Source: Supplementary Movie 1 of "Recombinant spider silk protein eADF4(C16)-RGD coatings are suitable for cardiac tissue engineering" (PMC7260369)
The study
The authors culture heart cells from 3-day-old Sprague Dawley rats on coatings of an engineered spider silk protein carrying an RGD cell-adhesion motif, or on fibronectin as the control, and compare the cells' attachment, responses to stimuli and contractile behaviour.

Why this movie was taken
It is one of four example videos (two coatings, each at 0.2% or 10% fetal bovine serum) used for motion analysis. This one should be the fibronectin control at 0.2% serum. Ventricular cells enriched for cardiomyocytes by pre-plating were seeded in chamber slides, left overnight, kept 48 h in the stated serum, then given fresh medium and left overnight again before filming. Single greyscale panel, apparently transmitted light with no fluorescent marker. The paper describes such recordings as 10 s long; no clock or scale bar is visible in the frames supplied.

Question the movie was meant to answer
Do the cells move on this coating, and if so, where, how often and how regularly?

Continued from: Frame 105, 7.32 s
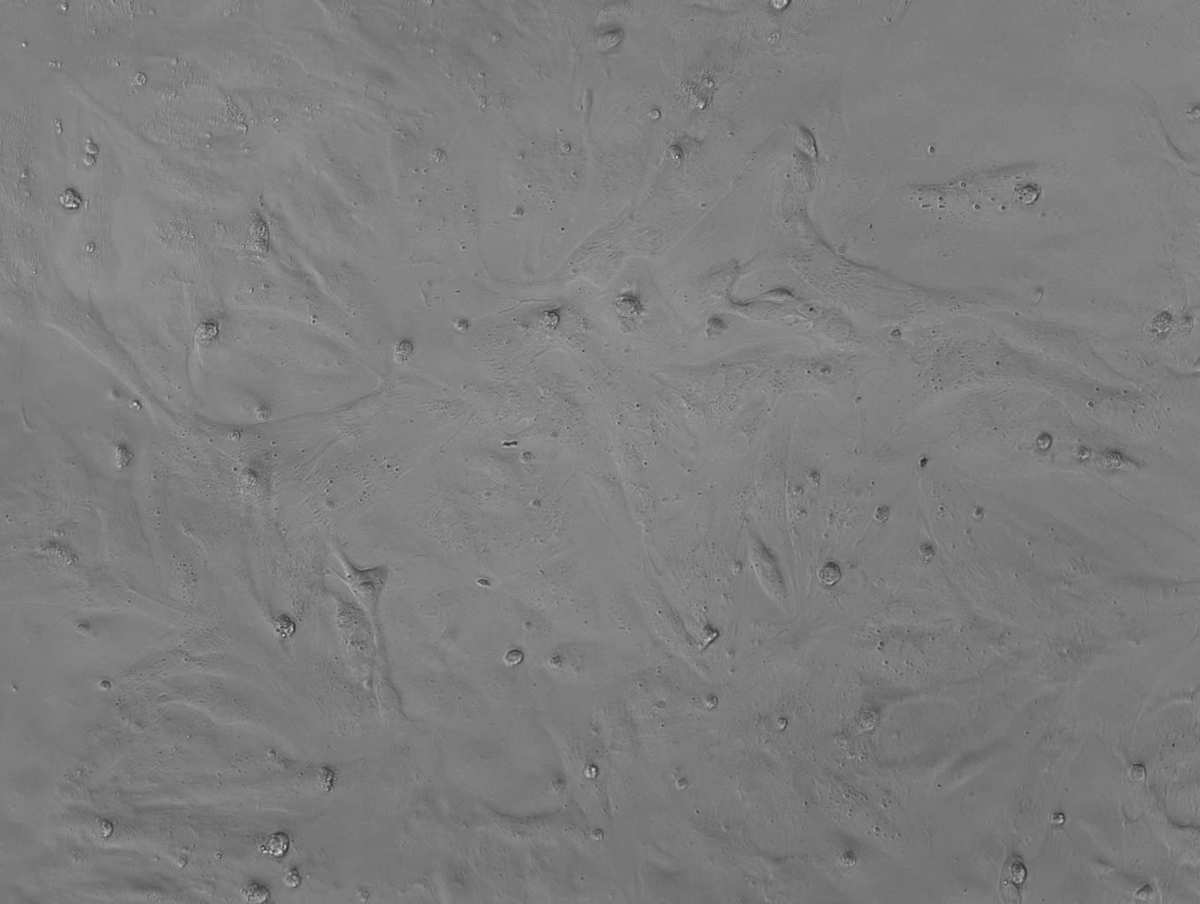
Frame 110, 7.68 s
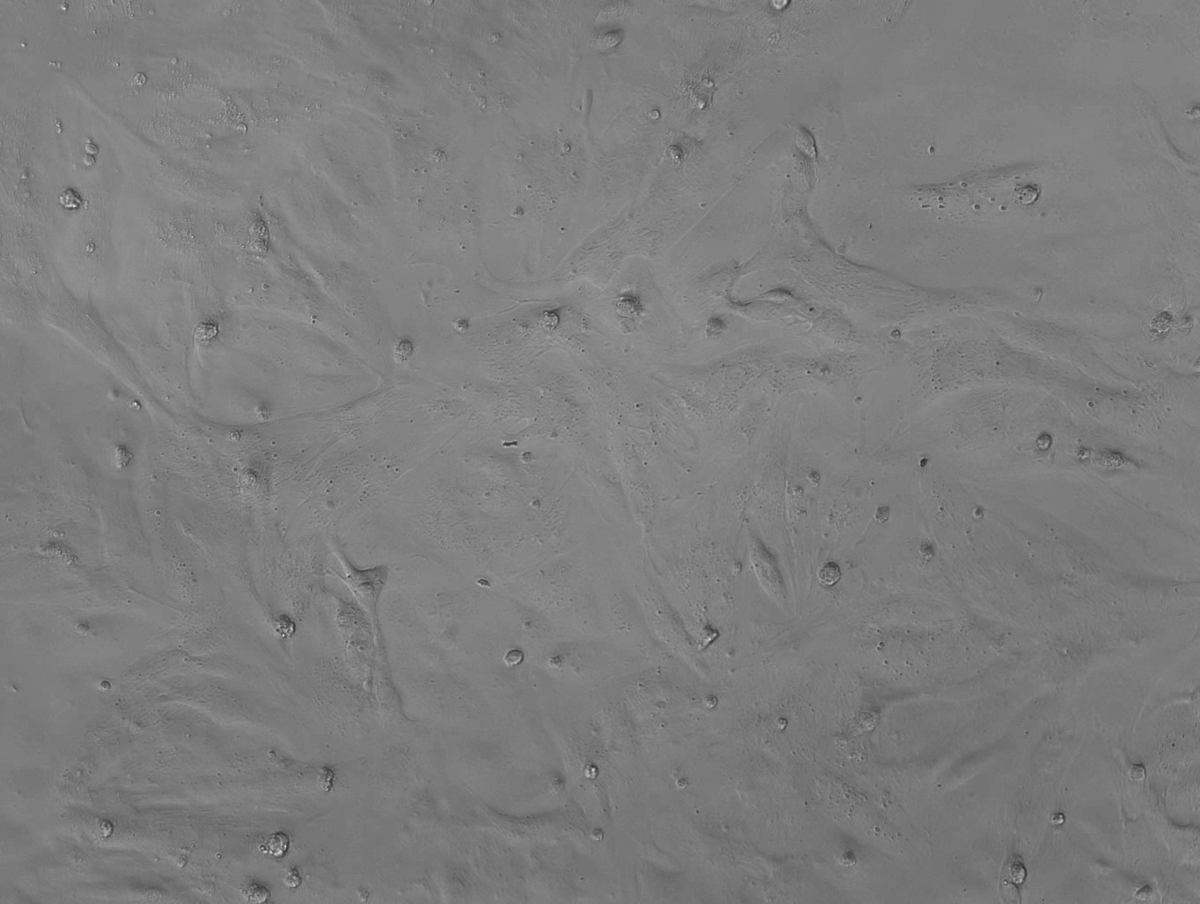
The sheet rests in diastole. The folded cell, the long cells running from it and the isolated flat cell keep their resting shapes, and only a few percent of the last beat's displacement is still fading. Excitable cells in this state are generally repolarised with low cytosolic calcium, though the movie reports only their lack of movement.

The ridged strip, which twitched alone between the opening of the recording and the first beat and again between the first and second, stays still. About 1.7 s have passed since the second beat began, short of the earlier 3.6 s interval, so this pause is no sign that beating has stopped.

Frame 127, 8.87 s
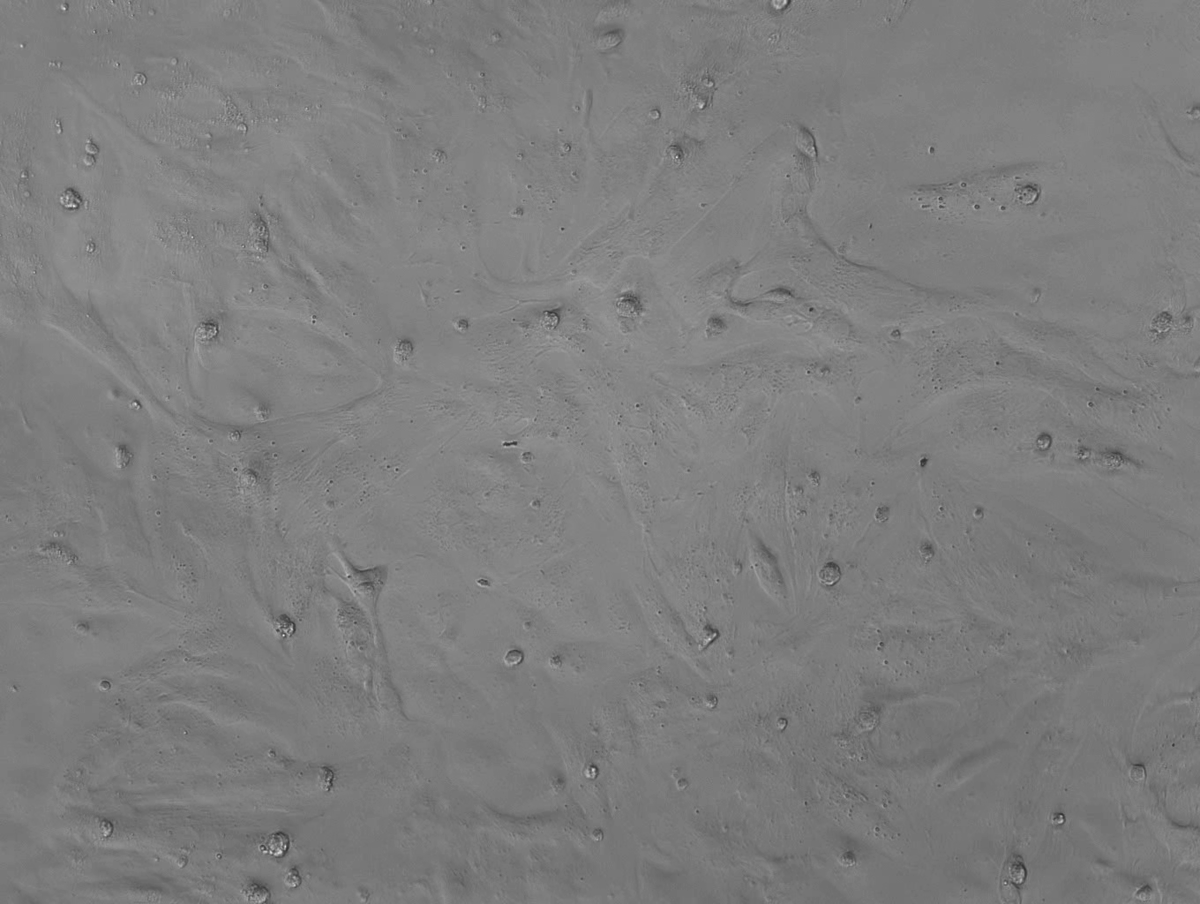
The sheet remains in diastole for the whole interval. The folded cell, the raised edge running from it, the isolated flat cell's dark granules and the ridged strip all stay at their resting positions, and no patch contracts clearly on its own. By 8.87 s, 2.9 s have passed since the second beat began.

Two coordinated beats in nearly 9 s mean that the cells spend most of their time relaxed. The excitation must start somewhere, but the field gives no sign of a cell that moves before the others, so the pacemaking cells may lie outside it, or the wave may cross too quickly to follow. The long pauses probably reflect slow spontaneous depolarisation in the pacemaking cells, or failed attempts that leave no movement. One field cannot separate these, nor show how low serum or fibronectin contributes.

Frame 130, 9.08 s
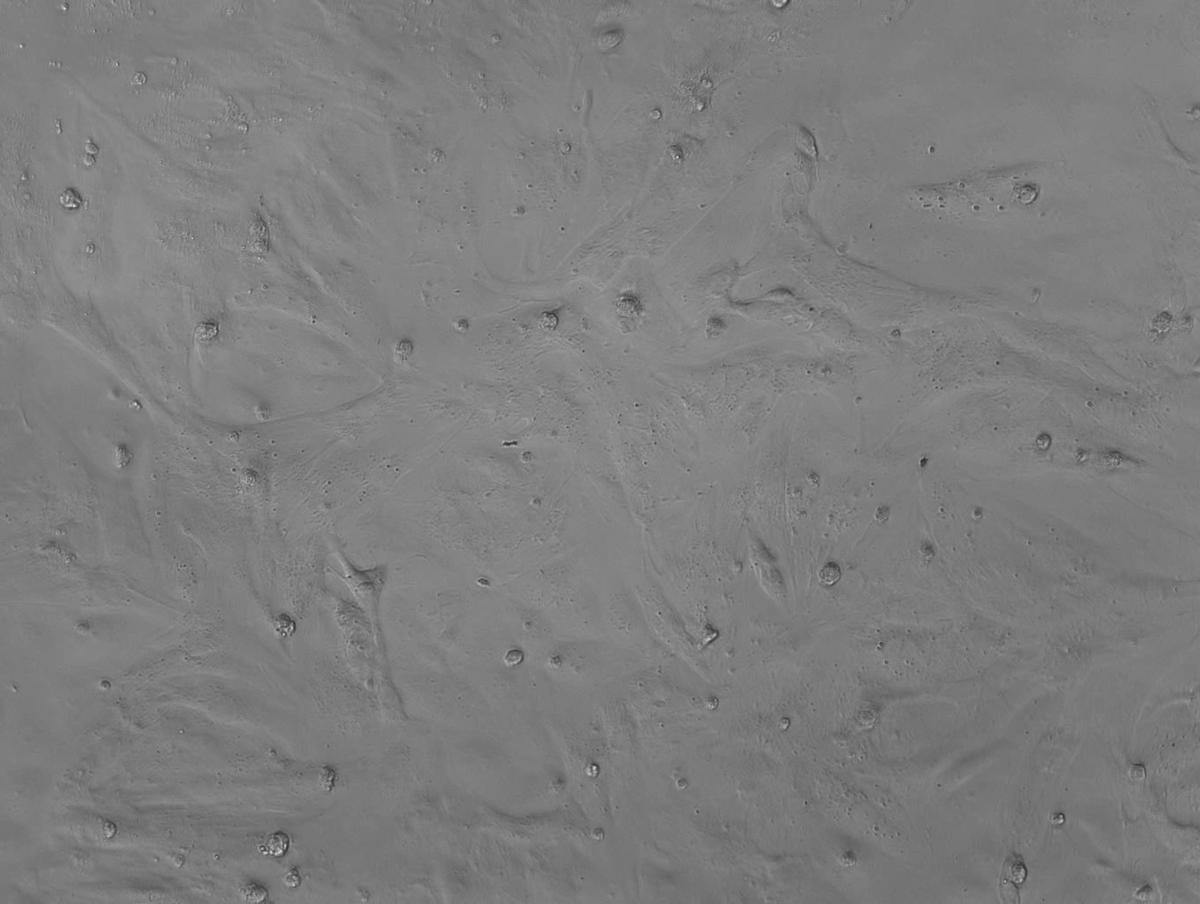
The sheet fires its third coordinated beat. Patches across the field start to move at about 8.95 s, pass half of their full displacement at 8.98 s and reach about 94% by 9.08 s. The dark granules in the ridged cell below the arched border, the rounded bodies on the ridged strip and the isolated flat cell are all pulled as in the earlier beats.

This beat follows the second by 3.0 s, against 3.6 s between the first and second. The mean of 3.3 s corresponds to about 18 beats per minute, but two unequal intervals cannot establish how regular the rhythm is. The repeated, nearly simultaneous onset across cells separated by still areas supports electrical coupling through gap junctions. A purely mechanical spread would be expected to reach the nearest patches first and fade with distance, although onset differences shorter than a frame would be missed.

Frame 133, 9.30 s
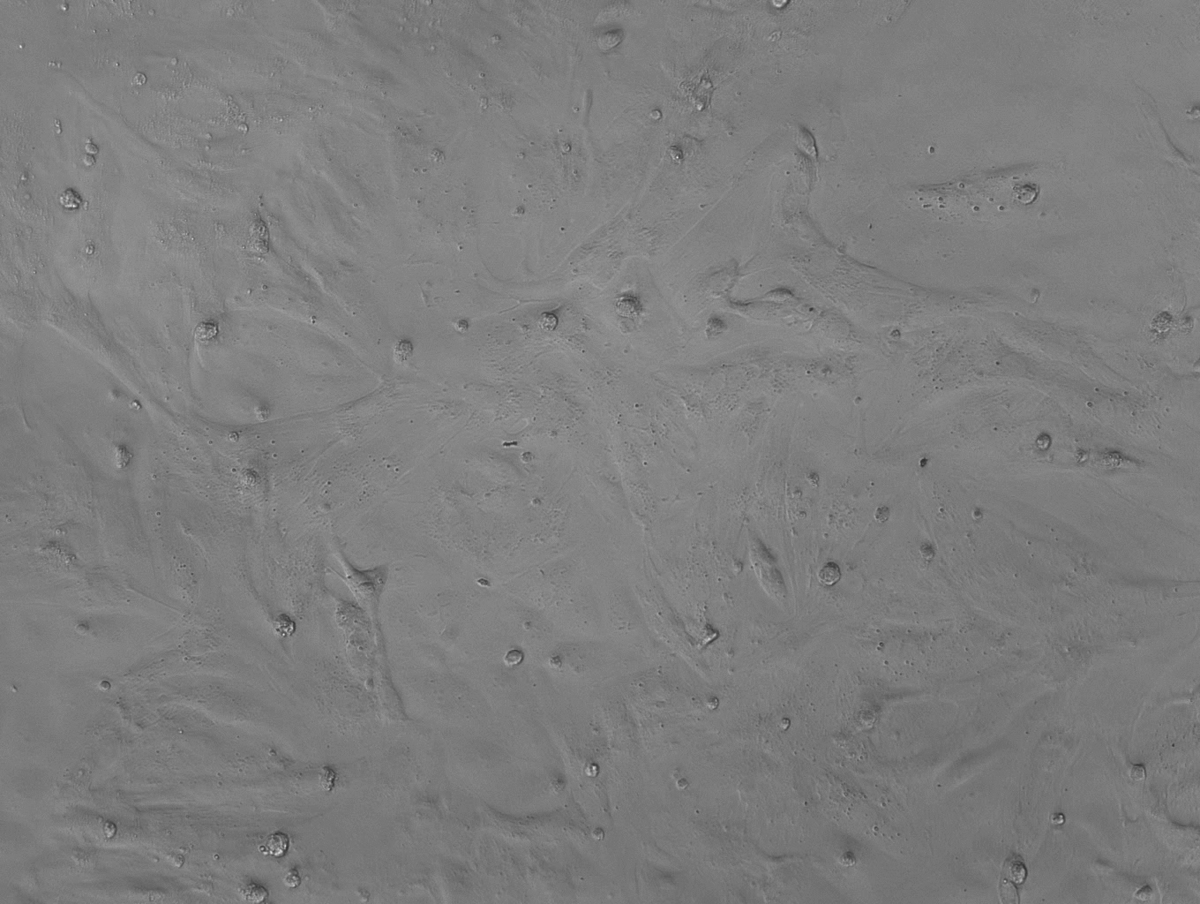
The cells hold the third beat at full shortening. Displacement is above 95% of its maximum throughout and peaks near 9.3 s, again a plateau and not a brief spike. The granules in the ridged cell between the arched border and the spindly, raised cell stay pulled toward one end, while the raised cell's forked end moves much less and the border's tip barely at all.

Sustained calcium and cycling cross-bridges would keep the cells short while stretched neighbours and adhesions balance their pull. Peak displacement is about the same as in the first two beats even though the preceding pause was shorter, so recovery of calcium stores does not visibly limit contraction at this slow rate. Movement is only a rough guide to force, however, and anchoring could hide small differences.

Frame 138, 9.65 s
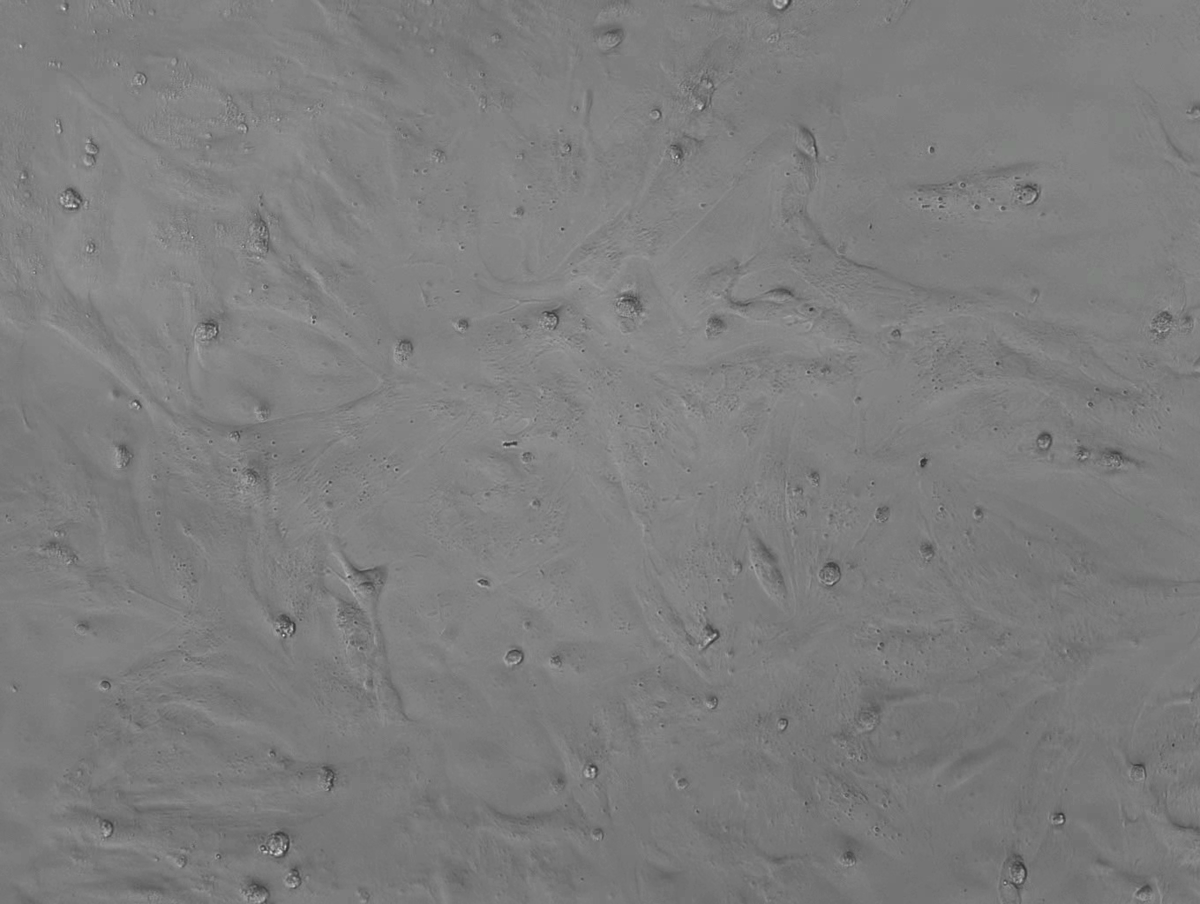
The third beat relaxes. Displacement holds near its peak until about 9.45 s, passes half at 9.61 s and has fallen to about 40% by 9.65 s. The shortening therefore lasted about 0.62 s at half height, matching the second beat and close to the first. The fan of ridged cells beside the spindly, raised cell and the rounded bodies on the ridged strip recoil toward their resting places.

The patches again let go in much the same order, the isolated flat cell before the ridged cell below the arched border, so relaxation timing differs reproducibly between cells that are excited together. A calcium reporter would show whether the slower cells clear calcium later or are simply held by their neighbours.

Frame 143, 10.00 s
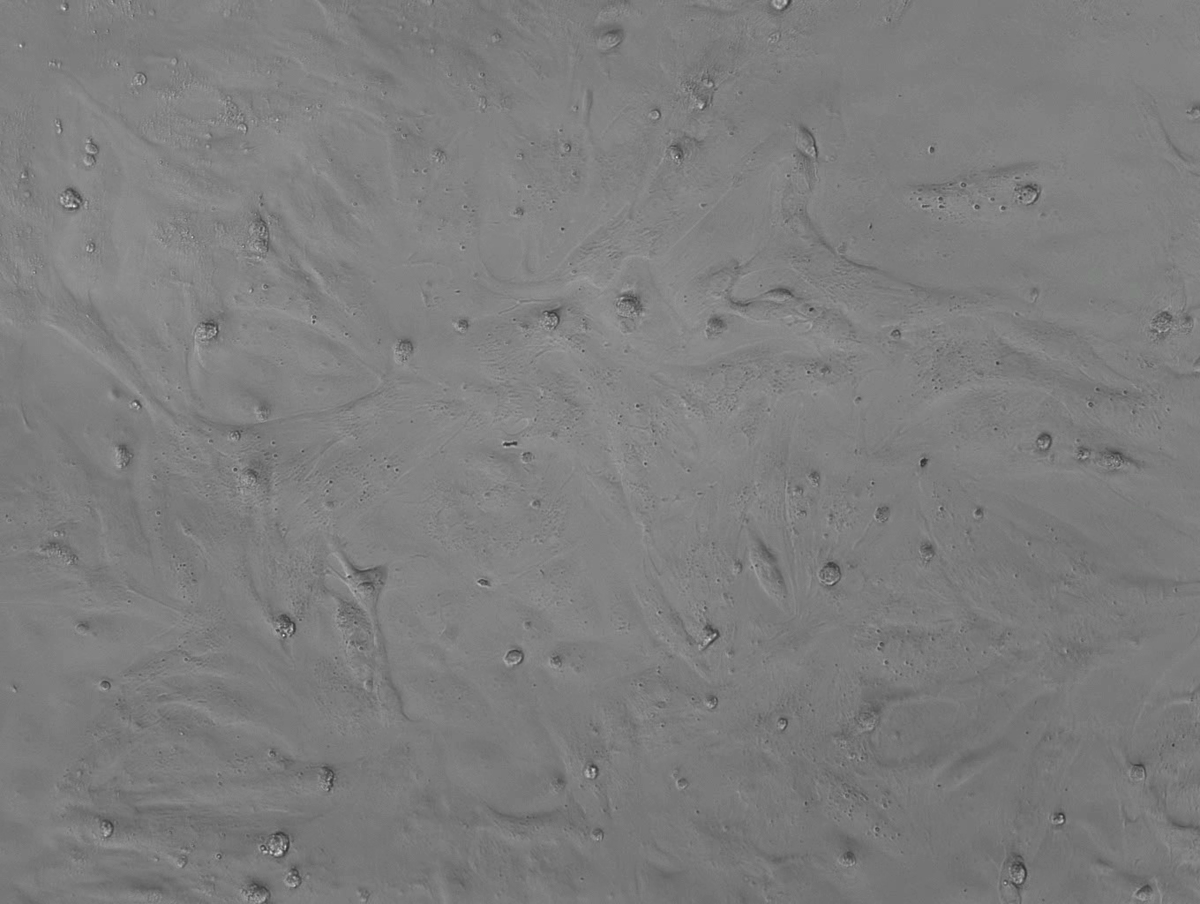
The sheet ends the recording in the slow tail of its third relaxation. Displacement falls from about 40% to about 16% of its peak by 10.00 s. The dark granules in the ridged cell below the arched border have not quite regained their resting position, while the rounded bodies on the ridged strip nearly have.

The field has therefore made three coordinated beats, starting at about 2.4, 6.0 and 9.0 s, or about 18 per minute. Each lasted 0.6–0.7 s at half height, and each moved the same patches in the same directions. Between them the sheet was relaxed, apart from small, local twitches. The cells on this coating are contractile and appear electrically coupled, but they beat slowly and shorten little. Whether the long pauses come from the low serum, the coating or the filming conditions cannot be told from one field.

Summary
Neonatal ventricular cells form a flat, well-adhered sheet that beats slowly and in a coordinated way. In cardiomyocytes generally, calcium release lets myosin shorten the myofibrils, and adhesions and junctions carry that force to the substrate and neighbours. Here three beats start at about 2.4, 6.0 and 9.0 s. In each, patches throughout the field begin to move within about 0.1 s of one another, reach full shortening in 0.15–0.4 s, and relax by a fast recoil and a slow tail. Shortening lasts 0.6–0.7 s at half height. The same patches move in the same directions each time, often converging on one cell, which rules out stage movement. The pull is small, at most about 0.4% of the field's width, so firm adhesions and passive neighbours probably hold the cells. The tip of the arched border and the smooth central area hardly move, while the isolated flat cell shortens with every beat. The crisper texture that recurs about every 0.85 s is an image-coding effect, not cell thickening. Between beats, one ridged strip twitches alone, at about 0.85 and 4.3 s.

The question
Answered for this field: the cells do move. About half of the field is visibly displaced in each beat, in ridged and granular patches scattered throughout it. Three beats in 10 s, with intervals of 3.6 and 3.0 s, give about 18 per minute. Two intervals differing by 0.6 s do not establish regularity. The companion movies, assigned by the supplement's order and assumed to be 10 s long, also beat. Intervals are about 2.2 s on fibronectin at 10% serum, 2.6–3.0 s on the silk coating at 0.2%, and 1.1 s on silk at 10%. Faster beating at higher serum is consistent with these four examples, but one movie per condition cannot establish an effect of serum or coating.

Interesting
1. The ridged strip twitches alone between field-wide beats, less than half as far as in them, and its neighbours do not follow. Spontaneous calcium release, or a few weakly coupled pacemaking cells, could cause this. Confidence in the movement is fairly high, in its cause low. Calcium imaging with voltage recording, and ryanodine to block release, would test it.

2. Patches separated by nearly still cells start together but relax over about 0.2 s, in an order largely repeated in all three beats. Gap junctions probably synchronise the start, directly or through passive fibroblasts, while each cell's calcium removal, action potential length or load sets its relaxation. Confidence is moderate for the timing and low for the cause. Calcium imaging with a gap-junction blocker, followed by troponin and vimentin staining, would test this.

3. Two widely separated small bodies drift steadily toward the same side from 0.00 to 10.00 s, by about 1% of the field's width, through beats and pauses alike. They are probably unattached debris carried by slow flow of the medium. Confidence in the drift is high, but in its cause only moderate. Suspended beads, with and without temperature control, would test it, and would show which bodies are safe for motion analysis.

